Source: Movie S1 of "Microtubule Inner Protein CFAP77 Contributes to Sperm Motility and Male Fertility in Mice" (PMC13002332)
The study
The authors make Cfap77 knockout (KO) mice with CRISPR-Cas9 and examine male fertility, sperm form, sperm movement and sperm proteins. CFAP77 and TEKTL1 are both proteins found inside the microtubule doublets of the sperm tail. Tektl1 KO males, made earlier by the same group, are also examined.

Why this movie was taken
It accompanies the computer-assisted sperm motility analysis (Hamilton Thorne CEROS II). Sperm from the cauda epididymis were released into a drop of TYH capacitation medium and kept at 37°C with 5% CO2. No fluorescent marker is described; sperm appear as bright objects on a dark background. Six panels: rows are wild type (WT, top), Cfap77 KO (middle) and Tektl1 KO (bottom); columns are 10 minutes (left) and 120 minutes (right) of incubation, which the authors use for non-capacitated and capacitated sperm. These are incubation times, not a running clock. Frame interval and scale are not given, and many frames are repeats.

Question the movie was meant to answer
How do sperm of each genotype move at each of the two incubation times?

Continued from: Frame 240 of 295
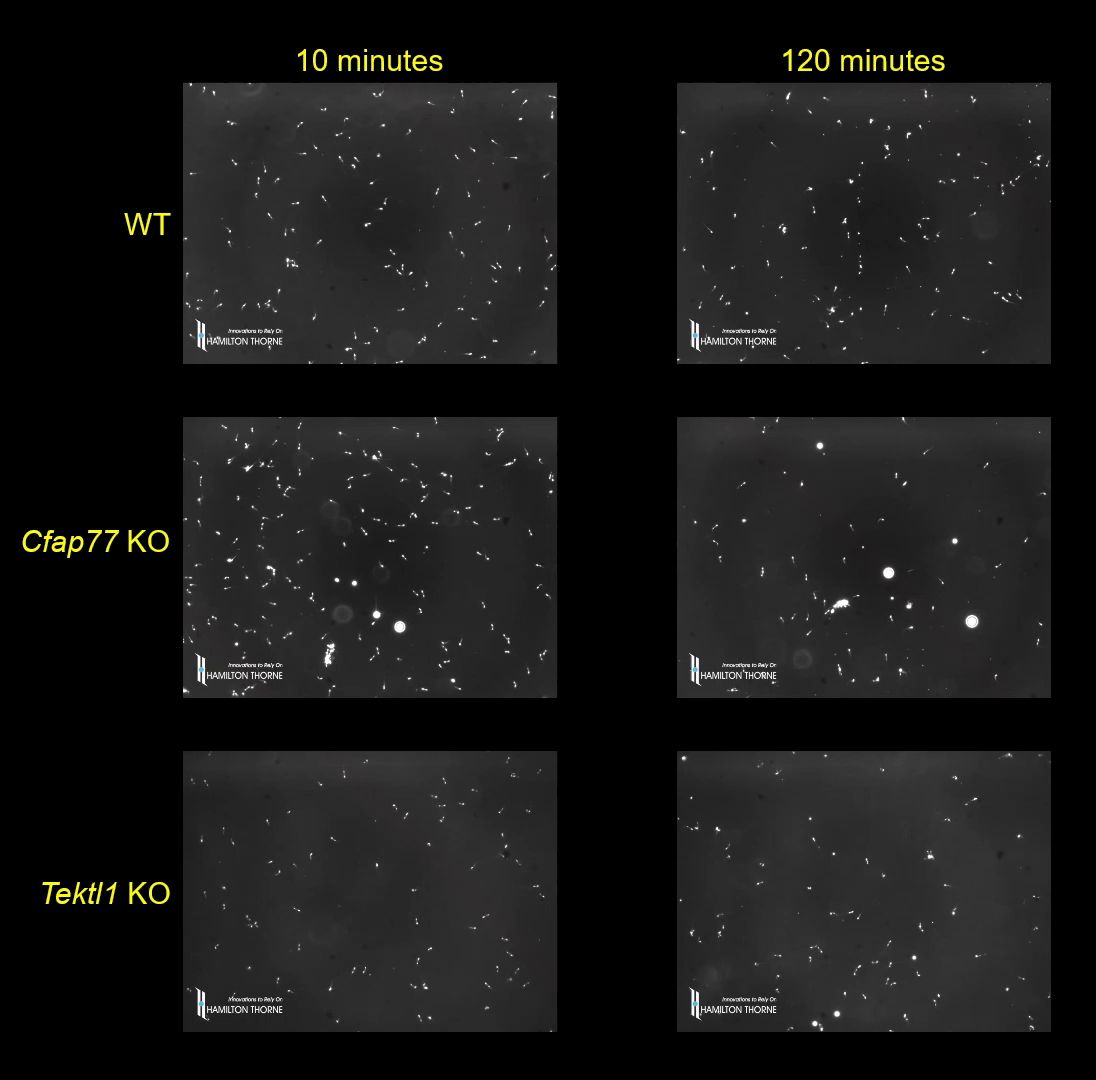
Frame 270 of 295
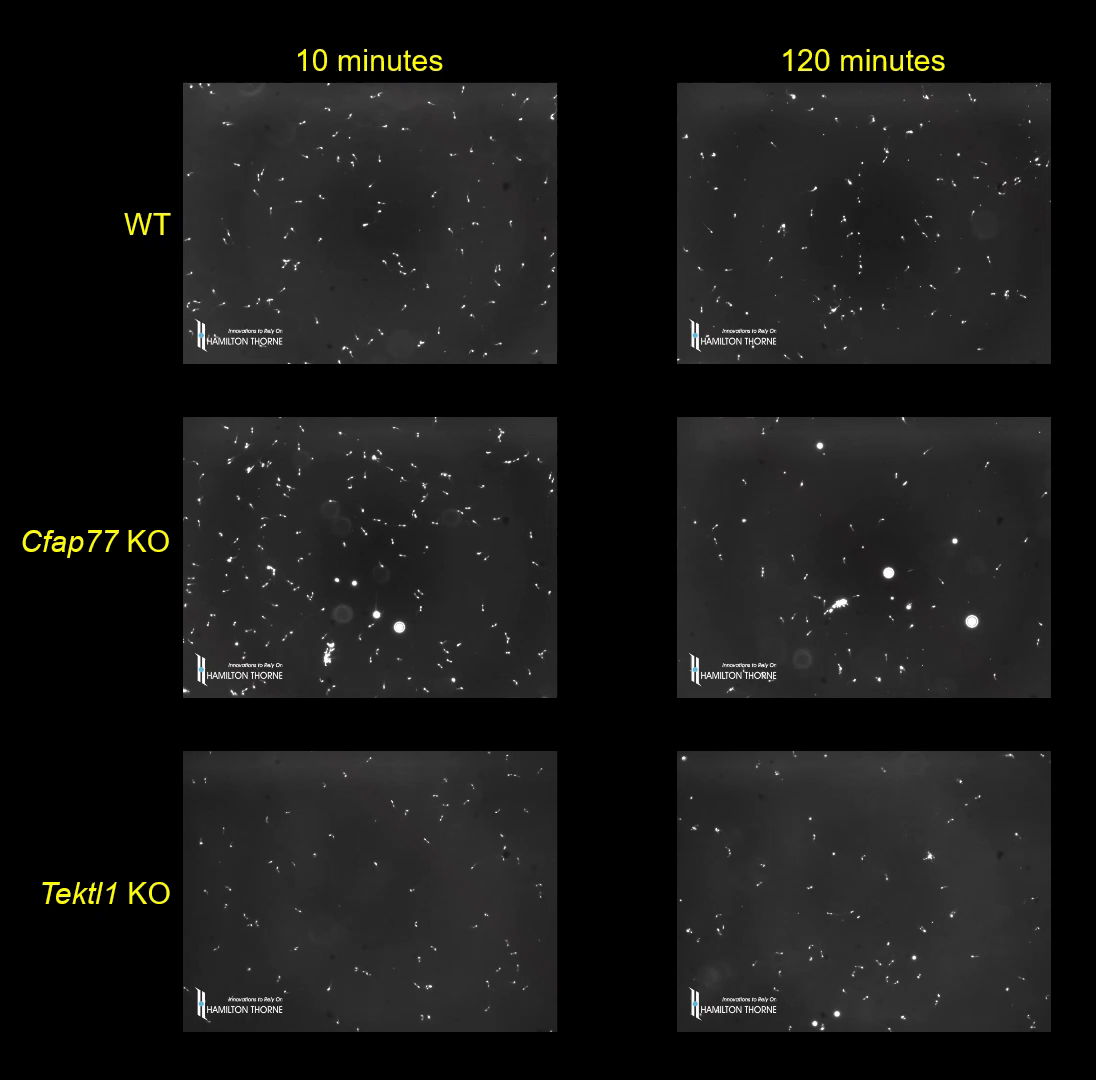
WT sperm at 10 minutes continue to progress while yawing their heads. The group left of centre sorts itself into smaller groups as its members swim apart, and the central cell moves a little further with its tail now trailing faintly behind. At 120 minutes, several WT neighbours again change spacing independently; their courses are more crooked and gain slightly less ground, as in partly hyperactivated populations, although no full turn can be traced.

*Cfap77* KO sperm at 10 minutes still include slow, separately moving cells beside the nearly fixed round bodies, consistent with dynein-driven bending in some cells without CFAP77. At 120 minutes, most hold position. In *Tektl1* KO at 120 minutes, one bright object right of centre becomes more branched with little net travel, probably two or more touching cells reorienting; most other sperm there keep moving along curved courses. The genotypes now differ in kind: nearly all early WT cells travel straight, most *Tektl1* KO cells travel less far and often curve, and many *Cfap77* KO cells do not travel at all.

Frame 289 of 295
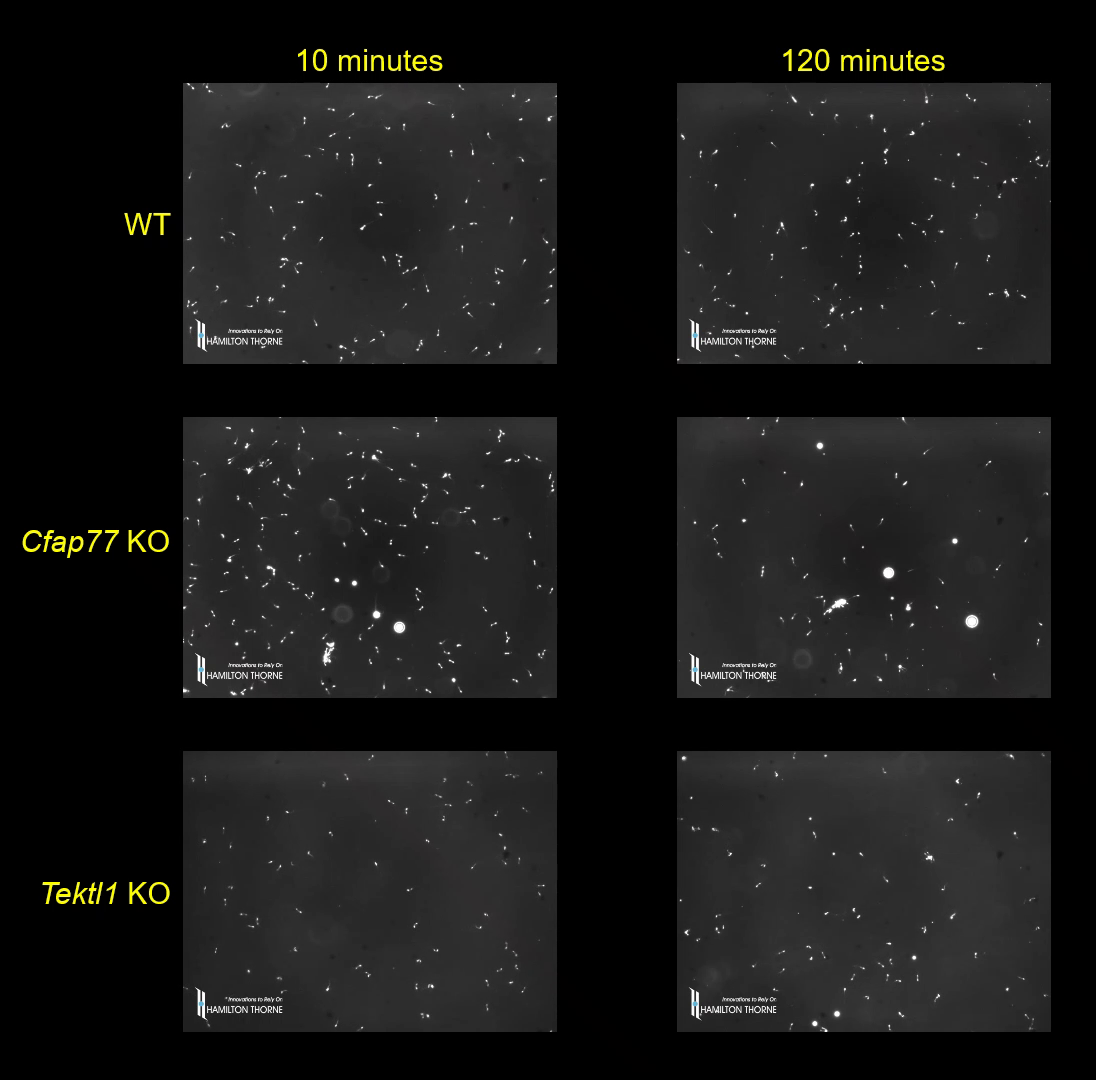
Early WT sperm finish the clip about three head-and-midpiece lengths from where they began, mostly along straight courses with side-to-side head swings, so their beats drive efficient progression. All of this probably fits into about three quarters of a second. The central cell creeps on with its tail faintly visible behind it. WT sperm at 120 minutes end with less straight paths and wider head swings, which suggests hyperactivation in some cells without showing their tail bends.

Most *Tektl1* KO sperm have travelled too, about two lengths at 10 minutes and less at 120, where most courses bend round; the branched object remains branched and nearly in place. The *Cfap77* KO swimmers have gone only about one length, and many sperm at 10 minutes and about half at 120 have kept their places throughout. Loss of CFAP77 therefore leaves some tails able to beat, but few able to carry the cell far. Hyperactivation in either knockout cannot be judged without resolved tails.

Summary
Dynein-driven sliding of flagellar doublets bends the sperm tail, and travelling bends push the cell. CFAP77 and TEKTL1 meet at the outer junction and probably brace the doublets there against that strain. Tails are barely resolved, so heads report the beat. The title gives one tenth of real speed; frames 62 to 289 hold 45 distinct images, about three quarters of a second if taken at the usual 60 per second.

At 10 minutes nearly all WT sperm swim steadily forward, heads swinging, and end about three head-and-midpiece lengths away on fairly straight courses. At 120 minutes moving WT cells gain about a quarter less ground, with wider head swings and more crooked paths. *Tektl1* KO sperm mostly move at both times, but less far and often along curves. *Cfap77* KO sperm mix slow, curving swimmers with many that never leave their places, about half of them at 120 minutes. Cells head in different directions and round bodies stay nearly fixed, so shared drift does not explain this.

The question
Largely. Early WT sperm are progressive. Late WT sperm suggest partial hyperactivation: less net progress and wider swings, though not faster movement along the path. In other work on *Mus musculus*, straight-line speed likewise fell in capacitating medium while path speed held (PMC8773617). *Tektl1* KO sperm stay motile but progress about a third less than WT; at 120 minutes more than half of those travelling turn clearly, against about one in six in WT. *Cfap77* KO is the most affected: its movers cover about 40% of the matching WT distance, and it has by far the most stationary sperm. Many still spots in WT at 120 minutes are debris. One field per condition, unequal density and possible sticking to the chamber limit the comparison. Beat shape is not readable, so hyperactivation in the knockouts remains open.

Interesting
1. *Cfap77* loss looks more severe than *Tektl1* loss. In another knockout, losing CFAP77 also removed CCDC105, the other name of TEKTL1, and TEX43, opened B-tubules at the outer junction and increased S-shaped, O-shaped and shaking movements (PMC12551952). Losing the whole complex may weaken the doublet more than losing one part. The order is fairly certain in these fields, its cause is not, since still cells may be dead or stuck. Viability dye, low-adhesion chambers, high-speed tail imaging and electron microscopy of both mutants would test it.

2. The *Cfap77* KO clump at 120 minutes tilts by about 20 degrees and shifts about one head-and-midpiece length, while nearby round bodies stay fixed; the one at 10 minutes becomes more ragged. A local push is fairly certain, attached sperm as its source is a guess. Higher magnification and dynein inhibition would test it.

3. Bright round bodies are prominent in both *Cfap77* KO samples and few in *Tektl1* KO at 120 minutes, with none obvious in WT. They could be shed germ cells, but spermatogenesis looked normal in the other *Cfap77* knockout (PMC12551952), so fat or oil droplets from dissection are more likely. A genotype link is weakly supported. DNA and lipid stains across several males would decide.

